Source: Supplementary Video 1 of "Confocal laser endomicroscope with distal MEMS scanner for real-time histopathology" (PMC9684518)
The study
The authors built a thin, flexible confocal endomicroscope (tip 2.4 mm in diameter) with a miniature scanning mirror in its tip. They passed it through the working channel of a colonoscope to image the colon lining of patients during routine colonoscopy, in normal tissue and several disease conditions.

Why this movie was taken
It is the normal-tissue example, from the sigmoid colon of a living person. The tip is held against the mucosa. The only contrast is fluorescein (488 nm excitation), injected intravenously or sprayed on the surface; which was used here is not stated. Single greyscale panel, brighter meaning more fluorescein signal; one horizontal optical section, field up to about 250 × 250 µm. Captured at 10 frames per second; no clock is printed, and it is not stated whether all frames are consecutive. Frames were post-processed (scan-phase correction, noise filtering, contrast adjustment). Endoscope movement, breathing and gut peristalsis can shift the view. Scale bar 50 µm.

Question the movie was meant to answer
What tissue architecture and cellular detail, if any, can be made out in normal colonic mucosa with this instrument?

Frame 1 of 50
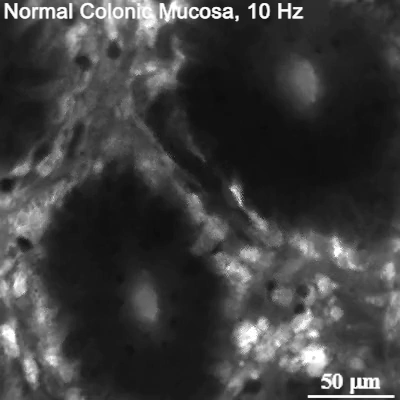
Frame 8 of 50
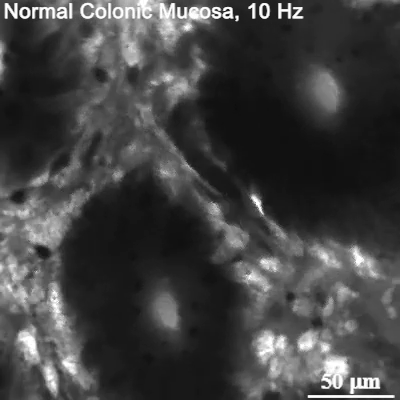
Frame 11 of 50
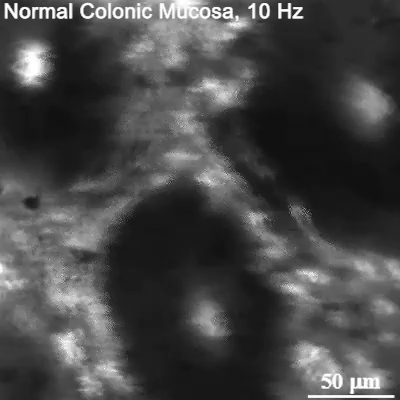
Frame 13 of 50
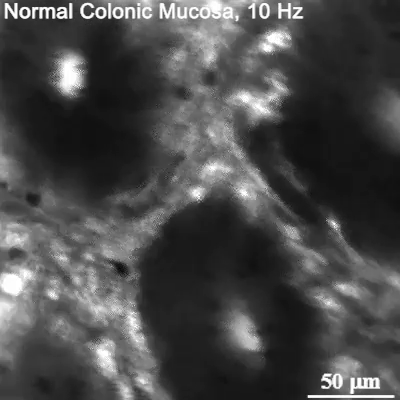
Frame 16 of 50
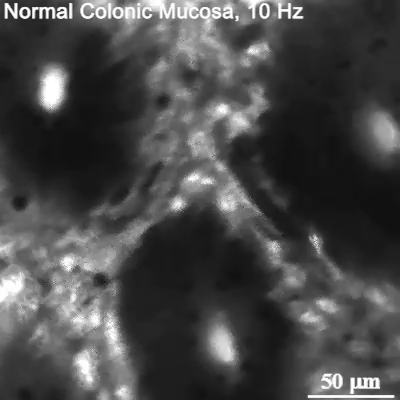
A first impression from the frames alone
A dye-excluding body shuttles along the strand but is held sideways, as if confined in a channel. Seen: relative to the neighbouring tissue-locked dark spot, the body (about 9 µm) creeps forward, retreats about 25 µm by frame 19, then advances about 55-60 µm to the fork by about frame 33. Through frame 26 its sideways offset from that spot stays at about 14-18 µm, although the mucosa swings sideways by tens of micrometres. It therefore follows the tissue across the strand and slips only along it. It also goes from faint (frames 13-20) to crisp (frame 29 onward) while the neighbouring spot stays sharp. Inference: free debris between tip and mucosa should slip in both directions, so the one-axis slip favours a cell in a narrow, slightly inclined vessel or tissue channel with slow, reversing flow. Against this, between about frames 6 and 19 its position along the strand barely changes in the field while the tissue slides, so partial coupling to the tip along a groove remains possible. No vessel wall is resolved.

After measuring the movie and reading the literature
Dark body shuttles along one tissue track
In one recording of living human colon, one round dark body about 9 µm across moves back and forth by up to 60 µm along a single line between the glands while following the tissue sideways; whether it is a cell inside a small vessel or debris in a surface furrow cannot be decided from the movie.

What the movie cannot give comes first. To place this body inside a vessel one needs a depth stack, a visible wall, a known intravenous dye, or a second cell on the same path. Depth and dye route are not available; wall and second cell were looked for and not found. The claim below concerns one body in one movie.

Between two crypts of a normal human sigmoid colon, a round dark body about 9 µm across moves along the bright strand of lamina propria. Registered on four tissue landmarks and located in 49 of 50 frames, it advances 9 µm, retreats 25 µm, advances 60 µm to the fork by frame 35, then creeps back 7 µm. It spreads 18 µm (SD) along the strand and about 1-2 µm across it, under either registration, while the tissue swings sideways by about 89 µm in the field. The precision has a limit: the neighbouring 'fixed' spot itself wanders 3-5 µm sideways, so the channel width is not measured.

Is it only dragged between tip and tissue? Such a particle should move at a speed between zero and that of the tissue. Along the strand the body breaks this rule in 26 of 47 steps, outrunning the tissue in 22 and opposing it in 4. The fixed spot breaks it in 0 of 49 and a visibly loose body at left in 1 of 23. That loose body follows only 36% and 55% of tissue motion and slips on both axes; this one follows essentially all of the sideways motion. So motion is guided, and something other than drag pushes it. In frames 6-16, however, it holds nearly still lengthwise in the field, as tip coupling would give.

Two readings remain. A cell in a small vessel with slow, reversing flow is slightly preferred (about 45%); healthy colonic vessels averaging 10.6 µm would fit. Debris in a surface furrow, pushed by squeezed liquid, is nearly as likely (about 38%): the lens touches the surface with zero working distance, and similar loose debris is present. The change from faint to crisp is weak evidence for an inclined path, because the core stays equally dark while its surround brightens.

The paper's text does not mention it. Fig. 3c shows the body, unlabelled; supplementary Fig. S1 could not be opened. The other four movies show no repeat and are no fair test. The nearest paper opened, PMC5575283, already reports single-erythrocyte imaging and defective flow in gut tumours. What is left as new is one registered, reversing track in normal colon.

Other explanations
1. Debris, shed cell or bubble in a furrow between lens and mucosa, pushed by squeezed liquid: about 0.38. For: contact lens with working distance 0 µm, rinsed surface, a similar loose body at left, near tip-fixed lengthwise position in frames 6-16. Against: sideways coupling is complete; 22 of 47 steps outrun the tissue, which the loose body never does along its track against the lumen (0 of 23); its slip does not correlate with that of the loose body (r -0.26, -0.01). Simple drag is rejected; liquid flow in a groove is not.
2. Focal plane sliding through an oblique dark rod: about 0.07. Against: aspect ratio mostly 1.1-1.3 like the fixed spot, though 1.5-1.6 in frames 3, 4 and 45; a steep rod would need tens of µm of depth change, while landmark correlations stay mostly above 0.85. Some depth change is possible, since strand brightness doubles.
3. Shear between tissue layers: about 0.05. Local deformation is real (fixed spot wanders 3-5 µm SD sideways) but only 1.05 µm along the strand, where the body moves 60 µm.
4. Self-propelled cell or organism: below 0.03; too fast for leukocyte crawling (established knowledge).
5. Splice, scan distortion or identity swap: below 0.03; the kymograph is continuous, with one missing frame (9).

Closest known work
Nearest: PMC5575283 (opened by passages), pCLE of gastric and rectal cancer, intravenous fluorescein, 12 fps, single-erythrocyte scale, discontinuous or defective flow. Same: single blood cells and abnormal flow seen by endomicroscopy in human gut. Differs: tumour vessels that are visibly resolved; no tissue-registered single-body track with reversals in the passages read. Left as new: only that registered, reversing track of one body in normal colon, with unproven vessel location.
PMC3263616 (opened by passages): review stating pCLE shows capillaries and single red blood cells.
PMC6604483 (opened by passages): healthy colonic vessel diameter 10.62 µm by pCLE, which would fit a 9 µm body; static vessel measures.
PMC7760140 (opened by passages): review; leukocyte rolling and adhesion in gut from preclinical intravital work.
PMC13334891, PMC8754422 (not opened; titles and openings only): capillary stalling, brain.

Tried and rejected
Simple tip drag: rejected, 26 of 47 steps outside the allowed interval, with both controls near zero. Pure tip coupling: rejected overall, but not for frames 6-16 along the strand. Affine registration as main frame: extrapolates at the body; the result survives it (across SD 2.3 µm, along 17.6). Common driver with the loose body: no correlation. Oblique rod: disfavoured. Second body on the same line: none found. Vessel wall in registered means: none convincing. Neighbouring kymographs are mostly static, but the x=222 column shows some drifting or changing bands. The loose body's track after frame 36 sits at the image edge and was not relied on; the net-slip figure for frames 13-38 includes two such frames.

